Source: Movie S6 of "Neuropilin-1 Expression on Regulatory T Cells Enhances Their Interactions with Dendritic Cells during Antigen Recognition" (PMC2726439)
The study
The authors put mouse T cells together with immature dendritic cells (iDCs) grown from bone marrow, film their contacts, and compare regulatory T (Treg) cells with naive helper T cells. They also test surface molecules, including Neuropilin-1 (Nrp-1), with blocking antibodies.

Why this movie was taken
It is the antibody control for the Nrp-1 blocking experiment. Freshly isolated CD4+CD25+ (Treg) cells and iDCs had their Fc receptors blocked, were preincubated with an isotype control antibody (10 µg/ml), and were filmed with it still present at 37°C. No antigen is described as added. Single panel, transmitted light (DIC), 40× objective, no fluorescent marker. The authors tell T cells and iDCs apart by size and morphology. Filming started about 5 min after plating; one image every 10 s for 20 min, played 60 times faster than real time. The view is a crop of a 6.6-fold larger field. No clock or scale bar is visible in the two frames seen.

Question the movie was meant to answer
In the presence of the control antibody, do Treg cells and iDCs make contact, and how long does each contact last?

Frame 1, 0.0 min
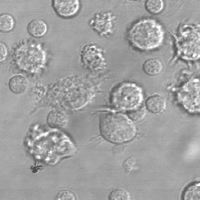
Regulatory T cells and immature dendritic cells have settled together and are mostly still separate, about 5 min after plating. By size and morphology, the Treg cells are probably the small, smooth, round cells, and the iDCs the larger ones with ruffles, spikes or thin processes. The iDCs vary: some are spread flat and others rounded, with fine protrusions that extend their reach. Two small, granular, knobbly cells near the top centre could be dying cells, so I would not assign them.

T cells normally crawl over dendritic cells, probing for peptide–MHC, and adhesion molecules such as LFA-1 and ICAM-1 hold the pair together. Without cognate antigen, such contacts are often brief. Nrp-1 has been reported on Treg cells and dendritic cells, where it may support adhesion. The isotype antibody should leave it free, so this movie gives the baseline contact duration for the blocking experiment.

Most Treg cells are round, with no obvious leading edge or uropod, so they do not look polarised for crawling yet. A few already abut iDCs: one beside the ruffled iDC at lower left, and others at the central iDC cluster. One frame cannot distinguish adhesion from chance settling; persistence or dragging together would favour adhesion.

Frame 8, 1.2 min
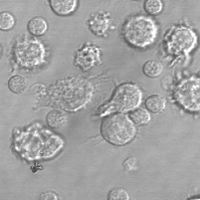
The dendritic cells are doing most of the moving, remodelling their surfaces within tens of seconds while most Treg cells stay round. In the central cluster, the upper iDC changes from round to pear-shaped as it pushes a broad, folded process out along its neighbour. Arp2/3-driven actin assembly probably powers this, as in other dendritic cell veils. At the right, the upper iDC replaces its stiff spikes with folded ruffles, and the one below draws in its knobbed process as a faint, thin veil appears.

The small cell wedged into the central cluster, probably a Treg cell, stays attached and goes from partly hidden to angular and elongated. That favours active adhesion, though emergence into focus could contribute.

The ruffled iDC at lower left slides past the Treg cell it abuts without dragging it along. Their edges still meet at 1.0 min and only just at 1.2 min, so this contact is already a minute old but looks weak; the Treg cell also touches the spread iDC. At upper left, an iDC lowers a thin, knobbed process onto a round Treg cell from about 1.0 min, a first brief probe.

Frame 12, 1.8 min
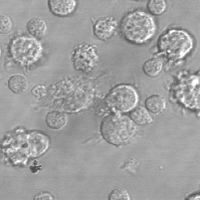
A dendritic cell now reaches a Treg cell by remodelling its surface. At upper right, the iDC swings its ruffled processes around toward the round Treg cell below; a thin fold meets it at about 1.5 min and is still there at 1.8 min. The Treg cell barely moves or changes shape, so the iDC makes the approach. Actin turnover probably drives this sweeping, but such a brief touch does not yet show adhesion.

A second contact begins the same way at upper left: the spiky iDC moves up until its body meets the Treg cell above it by about 1.7 to 1.8 min, while that Treg cell stays in place.

In the central cluster, the upper iDC withdraws its broad process and rounds up, leaving folded membrane at the junction with its neighbour. The wedged Treg cell remains attached and sharpens to a point facing away from the iDCs, perhaps early polarisation while its other side is held.

The lower-left iDC parts from its Treg cell by about 1.5 min and crawls away with ruffles leading and a smooth, rounded part trailing, probably its rear, though an attached cell is possible. A contact of little more than a minute, ending without drag, argues against strong adhesion there.

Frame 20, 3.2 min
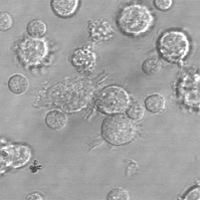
The upper-right iDC lets go of the Treg cell it was probing. Its folds still reach the cell at 2.0 min but have pulled back by 2.4 min, leaving the iDC rounded with one short stalk pointing toward the ruffled iDC below. That touch lasted under a minute, which fits antigen-free scanning with little adhesion. The Treg cell stays in place and looks fainter by 3.2 min, probably from a focus change or an overlying thin veil, so renewed contact is uncertain.

The wedged Treg cell behaves differently. As the upper central iDC shifts toward the spread iDC, this Treg cell moves the same way, while the lower iDC and the free Treg cell nearby hardly move. This strengthens the case for adhesion, now over at least 3 min. Its point is gone by 2.7 min, so my suggested polarisation was not sustained.

At upper left, another Treg cell keeps touching its iDC as the iDC shifts beneath it. The lower-left iDC crawls on, its smooth part still following.

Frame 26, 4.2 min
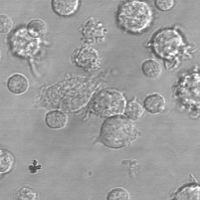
The upper-right iDC probes the same Treg cell again. A thin fold links them by 3.4 min, when the Treg cell looks teardrop-shaped, and lies against its near edge at 3.7 min. By 4.2 min the Treg cell is round and apparently free, while the iDC throws out new ruffles on its far side and underside. The fading at 3.2 min therefore probably did include renewed contact. Repeated touches without capture suggest weak adhesion.

At upper left, the iDC slides across its Treg cell until the two overlap. Its fringe of spikes thins as one long process extends behind it, perhaps a retraction fibre still anchored to the substrate. The Treg cell hardly moves, so this contact grows through iDC movement and is not proof of firm adhesion.

The wedged Treg cell has now stayed with the central iDCs for over 4 min, the clearest lasting contact. It fades near 3.6 min, then sharpens and shows a small spike by 4.0 min, perhaps renewed surface activity. The lower-left iDC has almost left view, its smooth part still following.

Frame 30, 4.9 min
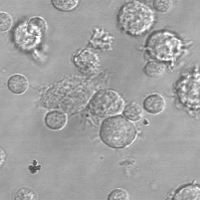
The upper-right iDC turns its repeated touches into a broader contact by bringing its cell body to the Treg cell. A fold meets the Treg cell by 4.4 min, then the iDC shifts toward it and overlaps its near side by 4.7 to 4.9 min. The Treg cell stays nearly in place but looks flattened, perhaps pressed or partly covered. The contact is under a minute old, so adhesion is unproven.

The upper-left iDC also moves further over its Treg cell. Its long process fans into branches, then shortens and thickens, moving with the body. This argues against my anchored retraction fibre and favours an actin-driven dendrite or veil.

The wedged Treg cell stretches to a point around 4.4 min, then rounds up yet stays attached, so its contact approaches 5 min. The lower central iDC smooths its edge, showing that adhesion there does not need continued ruffling.

The upper granular cell reshapes into blunt folds and shifts beside its neighbour, looking more like a live, motile cell.

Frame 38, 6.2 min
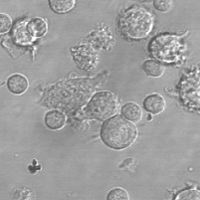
The wedged Treg cell remains attached beyond 6 min, but its hold seems to be shifting toward one partner. The upper central iDC pulls its near side away and becomes pear-shaped by 6.1 min, pushing folded membrane toward the Treg cell beside the spread iDC. The wedged Treg cell rounds up and barely follows, staying firmly against the lower iDC. This qualifies my earlier reading: its shared movement at 3.2 min need not mean a strong bond to the upper iDC.

The upper-right contact lasts this time, at least 1.5 min. The iDC gathers its ruffles on the far side and drifts slightly away, uncovering the Treg cell, which stays touching but is not dragged. Its slightly angular outline by 6.1 min could reflect early polarisation or mild tension.

The upper-left iDC keeps its Treg cell while spreading a thin, angular veil from 5.4 min, probably actin-driven. Its body also comes edge to edge with a second Treg cell at the border of the view by about 5.9 min, so one iDC now touches two Treg cells at once. The two granular cells come together by 6.1 min, further evidence that they are alive and motile.

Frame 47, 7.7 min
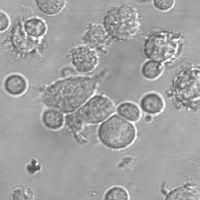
The two best-followed Treg contacts persist while their iDC partners keep reshaping around them. The wedged Treg cell, now held for over 7.5 min, flattens into an oval against the lower iDC while again abutting the upper one, so the shift toward one partner that I suggested did not last. The upper and lower iDCs broaden their own junction, and the upper iDC elongates, extending fine spikes and then a thick, folded process beside the Treg cell next to the spread iDC. Actin assembly probably drives this.

The upper-right contact reaches about 3 min. Its Treg cell rounds up by 6.7 min, so the angular outline was not lasting polarisation. The iDC withdraws its stalk, ruffles over more of its surface and shifts back, with a fold along the Treg cell by 7.7 min. Earlier brief touches have thus given way to a lasting contact, without antigen being described as added.

At upper left, the iDC replaces its veil with short spikes and parts from the second Treg cell by about 7.2 min, after little more than a minute of contact, while keeping the first. A thin process also spans from this pair toward another iDC above at about 6.4 to 7.2 min. The same iDC can therefore hold one Treg cell and let another go.

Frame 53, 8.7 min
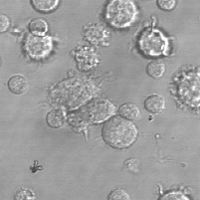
The upper-right Treg cell stays on its iDC until at least 8.6 min, taking that contact to just over 4 min. The iDC rounds up and swings round the Treg cell, gathering its ruffles on its upper and far sides. By 8.6 min the Treg cell has flattened where they meet and tapers on its free side, suggesting a broader, adhesive interface. The gap at 8.7 min coincides with a focus shift affecting every cell, and the two cells lie no further apart, so I would not call it detachment.

At upper left, the iDC draws itself into a compact sphere and moves mostly off its Treg cell, yet they stay joined edge to edge. Persistence after the overlap is lost makes chance stacking less likely.

The upper central iDC pulls in its folded process and spreads it into a ruffled lobe, probably by actin turnover, which now reaches the Treg cell beside the spread iDC. The wedged Treg cell remains attached beyond 8.5 min.

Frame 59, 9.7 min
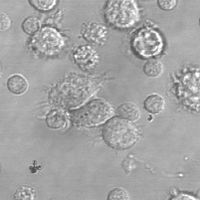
The three best-followed Treg contacts persist, now mainly through iDC repositioning. The upper-right iDC draws in its stalk and side ruffles and rounds up. A narrow gap seems to separate it from its Treg cell until about 9.2 min, but the two stay as close as before the focus shift and their edges clearly meet by about 9.4 min, so a real break is unlikely. As the iDC shifts sideways, the Treg cell briefly moves the same way while its free neighbour stays put, which weakly favours adhesion.

At upper left, the pair moves apart sideways, leaving only a small edge contact, as the iDC pushes up a folded, probably actin-driven veil beside the Treg cell. They seem to pivot around a small attachment, which may be weakening.

The upper central iDC retracts its ruffled lobe and becomes a smooth teardrop. Folded membrane now curves along the Treg cell next to the spread iDC, suggesting cupping rather than simple touching. The lower central iDC resumes ruffling on its far side, while the wedged Treg cell stays attached beyond 9.5 min.

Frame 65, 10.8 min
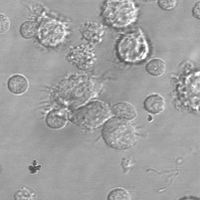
The upper-right iDC swings around its Treg cell instead of leaving it. The iDC shifts sideways while the Treg cell stays nearly in place, yet the distance between them hardly changes, and the meeting point moves from one side of the Treg cell round to the next. The Treg cell tapers toward the iDC at about 10.1 to 10.3 min, then rounds up, which suggests a small attachment under tension that later eased. By 10.6 to 10.8 min the contact is a narrow corner, after about 6 min. The iDC becomes teardrop-shaped, with a pointed process trailing opposite its movement, perhaps still held at its rear or by the neighbouring iDC.

The upper-left pair tightens again: the iDC draws its veil into ruffles, moves up beside its Treg cell and broadens their interface. My suggestion that this attachment was weakening did not hold up.

Folded membrane sweeps from the side to the top of the Treg cell beside the spread iDC, so the cupping is dynamic. The wedged Treg cell flattens into an oval but stays attached beyond 10.5 min.

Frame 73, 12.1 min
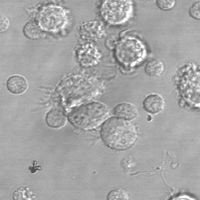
The upper-right iDC gives up its polarised shape and starts sampling in several directions. It draws in its pointed process and becomes round by about 11.4 min, then spreads thin, looping folds from several sides by 11.9 to 12.1 min. Local actin assembly probably pushes these out. Its body shifts only slightly, so process retraction with little travel suggests the process was not a firmly anchored rear. Its edge still meets the Treg cell from about 11.1 to 11.9 min, so any break near 10.8 min was brief and the contact has probably lasted about 7.5 min. By 12.1 min the two are starting to draw apart, with the Treg cell slightly angular.

The upper-left iDC climbs past its Treg cell, which shifts slightly toward it and becomes partly covered. This contact endures with renewed overlap, and the shared approach weakly favours adhesion.

Folded membrane withdraws from the Treg cell beside the spread iDC and gathers at the junction between iDCs, ending the cupping but leaving edge contact. The upper central iDC smooths into an oval. The wedged Treg cell remains pressed against the lower iDC beyond 12 min, despite a brief fade, while its contact with the upper one looks narrow.

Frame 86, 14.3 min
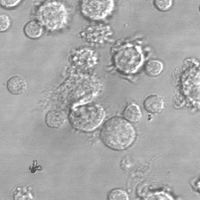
The wedged Treg cell gives up its upper iDC partner but keeps the lower one, taking that contact beyond 14 min. A gap opens by about 13.1 min as the upper iDC shortens from an oval and rounds up against the spread iDC. The Treg cell shifts slightly outward along the lower iDC and becomes angular by 14.3 min, its base still attached. Its partner's departure may have freed one side to reshape, while adhesion holds the other.

The upper-right pair separates and then meets again. A clear gap is present from about 12.3 to 12.9 min. The iDC's broad loops then give way to short, stubby folds, probably through actin turnover, and its body shifts alongside until their edges meet from about 13.3 min. The Treg cell barely moves, so the iDC again makes the approach.

The upper-left iDC slides off its Treg cell by 13.6 min, yet their edges stay joined, again favouring adhesion over stacking. Near the bottom, an arriving iDC pushes out thin, curled veils from about 13.1 min.

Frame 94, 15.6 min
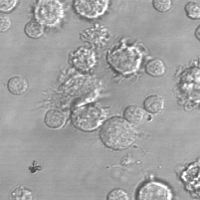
The upper-right iDC lets its latest contact narrow after about 2 min, as it turns toward its other neighbours. Its side facing the granular cells and the spread iDC sends out straight spikes, and the upper granular cell reaches back with thin processes that meet the iDC around 15.0 to 15.3 min. The iDC then becomes angular and shifts that way, opening a narrow gap from the Treg cell by 15.6 min that only a short fold still bridges. The Treg cell does not follow, so adhesion here is probably weak.

The wedged Treg cell slides along the lower iDC and broadens until it partly overlaps it, extending that contact beyond 15.5 min. Its angular shape was brief, not lasting polarisation. It now nearly touches the free Treg cell, so an attached cell can still move across its partner.

The upper-left iDC shifts away, yet its Treg cell stays joined. The bottom iDC withdraws its curled veils and rounds up with one short knob, probably through actin turnover and cortical contraction.

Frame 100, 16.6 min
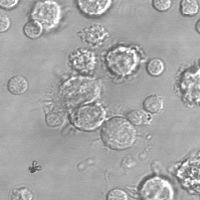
The wedged Treg cell keeps sliding outward along the lower iDC, extending that contact beyond 16.5 min. It is round until about 16.1 min, then lengthens into an oval, with a knobbly tip beside the small dark particle and its other end still against the iDC. This could be early polarisation for crawling, although its earlier points did not last.

The upper-right iDC withdraws its straight spikes, rounds up and drifts slightly away from its Treg cell. A short process still bridges them at about 16.0 to 16.1 min, but by 16.6 min the link is tenuous at best. The Treg cell again does not follow.

The spread iDC draws in much of its spiky fringe, while a looped fold gathers over the Treg cell beside it, renewing the cupping. The upper-left pair stays joined, with slight overlap returning. The bottom iDC swells its knob into a thin loop and sends fine processes toward a neighbouring small round cell, probably a Treg cell.

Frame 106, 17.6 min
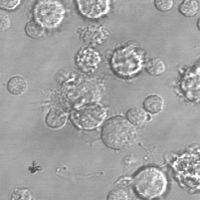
The wedged Treg cell pulls in its free tip but keeps its hold on the lower iDC, taking that contact beyond 17.5 min. It narrows to a teardrop ending at the dark particle by about 17.0 min, then rounds up with the particle still at its edge, so the elongation I read as possible early polarisation again did not last. Its outward slide has stopped, and adhesion probably outlasts these bouts of cortical reshaping.

The upper-right iDC renews its link instead of losing it. It extends a tapered process to its Treg cell from 16.8 to 17.1 min, then moves its body up behind it and rounds, leaving the two edge to edge or nearly so. The iDC again does the approaching.

The spread iDC ruffles more, and its fold coincides with a brief notch in the neighbouring Treg cell near 17.0 to 17.1 min, suggesting local pressing. The bottom iDC withdraws its looped knob while curling a veil over its small round neighbour. The upper-left pair remains joined and overlapping.

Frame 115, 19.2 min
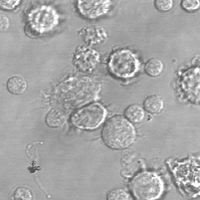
The wedged Treg cell extends its surface once more, then rounds up still attached to the lower iDC, taking that contact beyond 19 min. Its tip sharpens toward the free Treg cell and the dark particle at about 18.2 min but is gone by 18.5 min, leaving the two Treg cells edge to edge or nearly so. This looks like another brief protrusion, not crawling polarity. The lower iDC keeps a smooth edge with fine, straight spikes, so this bond persists without broad ruffling.

The upper-right iDC does the opposite: its short link to its Treg cell thins as its folds withdraw, leaving a narrow gap by 19.2 min. Contact there remains intermittent and probably weakly adhesive.

The upper-left iDC moves back over its Treg cell, overlapping about half of it. The Treg cell beside the spread iDC is pinched as folds press in at 18.2 to 18.5 min, then rounds up as they withdraw, still overlapped by the iDC's fringe. The bottom iDC replaces its curled veil with fine spikes, then thin loops on another side, probably through rapid actin turnover.

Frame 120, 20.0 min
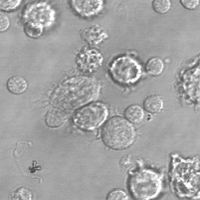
The upper-right iDC reaches for its Treg cell again. It grows a small knob on the facing side by 19.3 min, which lengthens into a tapered process that bridges the gap by 19.8 to 20.0 min. The Treg cell stays in place while the iDC body shifts slightly, so the iDC again renews this intermittent contact, probably by local actin assembly.

The wedged Treg cell stays round and attached to the lower iDC, taking that contact to nearly the whole 20 min; its true duration is longer, because filming ends first. The upper-left iDC slides partly off its Treg cell, uncovering it, yet they remain overlapped.

The spread iDC gathers into a smoother oval while keeping its Treg neighbour, and the bottom iDC shrinks its thin loops to a small tuft.

With control antibody and no described antigen, some Treg–iDC contacts therefore last many minutes while others flicker. Whether Nrp-1 sustains them requires the blocking-antibody movie.

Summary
Immature dendritic cells drive most encounters here, reaching, ruffling and shifting against Treg cells (both identified by size and shape) that stay mostly round and in place. Actin turnover probably powers this remodelling, while adhesion molecules not visible here decide whether a touch lasts. The Treg cell wedged into the central cluster stays on the lower iDC for nearly 20 min. It drifts inward along that iDC until about 12 min, loses its upper partner around 13 min, then slides back outward until about 17 min. The Treg cell beside the spread iDC keeps contact for most or all of the movie as folds repeatedly curl over it. The upper-left pair persists from about 1.8 min to the end, through overlap and edge-only contact. The upper-right iDC instead touches briefly at 1.5 to 4 min, holds contact from about 4.4 to 12 min while swinging around its Treg cell, separates, returns at about 13.3 to 15.5 min, then links only intermittently. Other touches are short: the lower-left iDC leaves its Treg cell by 1.5 min, and the upper-left iDC touches a second Treg cell only from about 5.9 to 7.1 min. One Treg cell at the left is probed by a thin process near 1 to 2 min and otherwise stays free; the one beside the wedged cell never meets an iDC. Brief points on Treg cells never become sustained crawling polarity.

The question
Yes: with control antibody and no described antigen, Treg cells and iDCs make contact. Individual durations range from under 1 min to about 7.5 min at upper right, at least 18 min at upper left, and nearly 20 min for the wedged cell and probably the cell beside the spread iDC. The 4.2, 9.7, 15.6 and 20.0 min frames show these persistent pairs. The movie answers partly: contact is clear, but the longest durations are minimum values because filming cuts them off, and overlap, narrow gaps and focus shifts blur some start and end points. With few pairs in one cropped field, it gives no reliable average. A review of this study reports that Treg–iDC contacts longer than 400 s depended on MHC class II and fell with Nrp-1 blocking antibody (PMC3839227); several contacts here pass that length, but this control alone cannot show what sustains them.

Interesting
1. iDCs make nearly all the approaches: the six Treg cells followed end within about a quarter of a cell diameter of where they began, while the upper-left and upper-right iDCs travel more than two Treg diameters. Freshly isolated Treg cells may lack crawling cues on this substrate, so iDC motility may set the encounter rate. I am confident of the pattern, not the cause. Track both cell types with ICAM-1 or CCL21 added, or with only the iDC cytoskeleton inhibited.

2. The wedged Treg cell slides in and back out along an often smooth iDC without letting go, by about two-thirds of its own diameter. The adhesion may be laterally mobile and maintained without broad iDC protrusion. I am fairly sure of the sliding, less so of the mechanism; passive displacement or transport by the iDC surface is possible. Image labelled LFA-1, ICAM-1 and Nrp-1, and test attachment under flow.

3. The iDC folds cup and pinch the Treg cell beside the spread iDC (about 9.7, 16.6 and 18.2 to 18.5 min). This could enlarge the sampling area, or be undirected ruffling against an obstacle. I am moderately sure folds press on it, but DIC cannot show wrapping in depth. Use 3D imaging with membrane dyes, comparing Treg cells, naive T cells and inert beads.

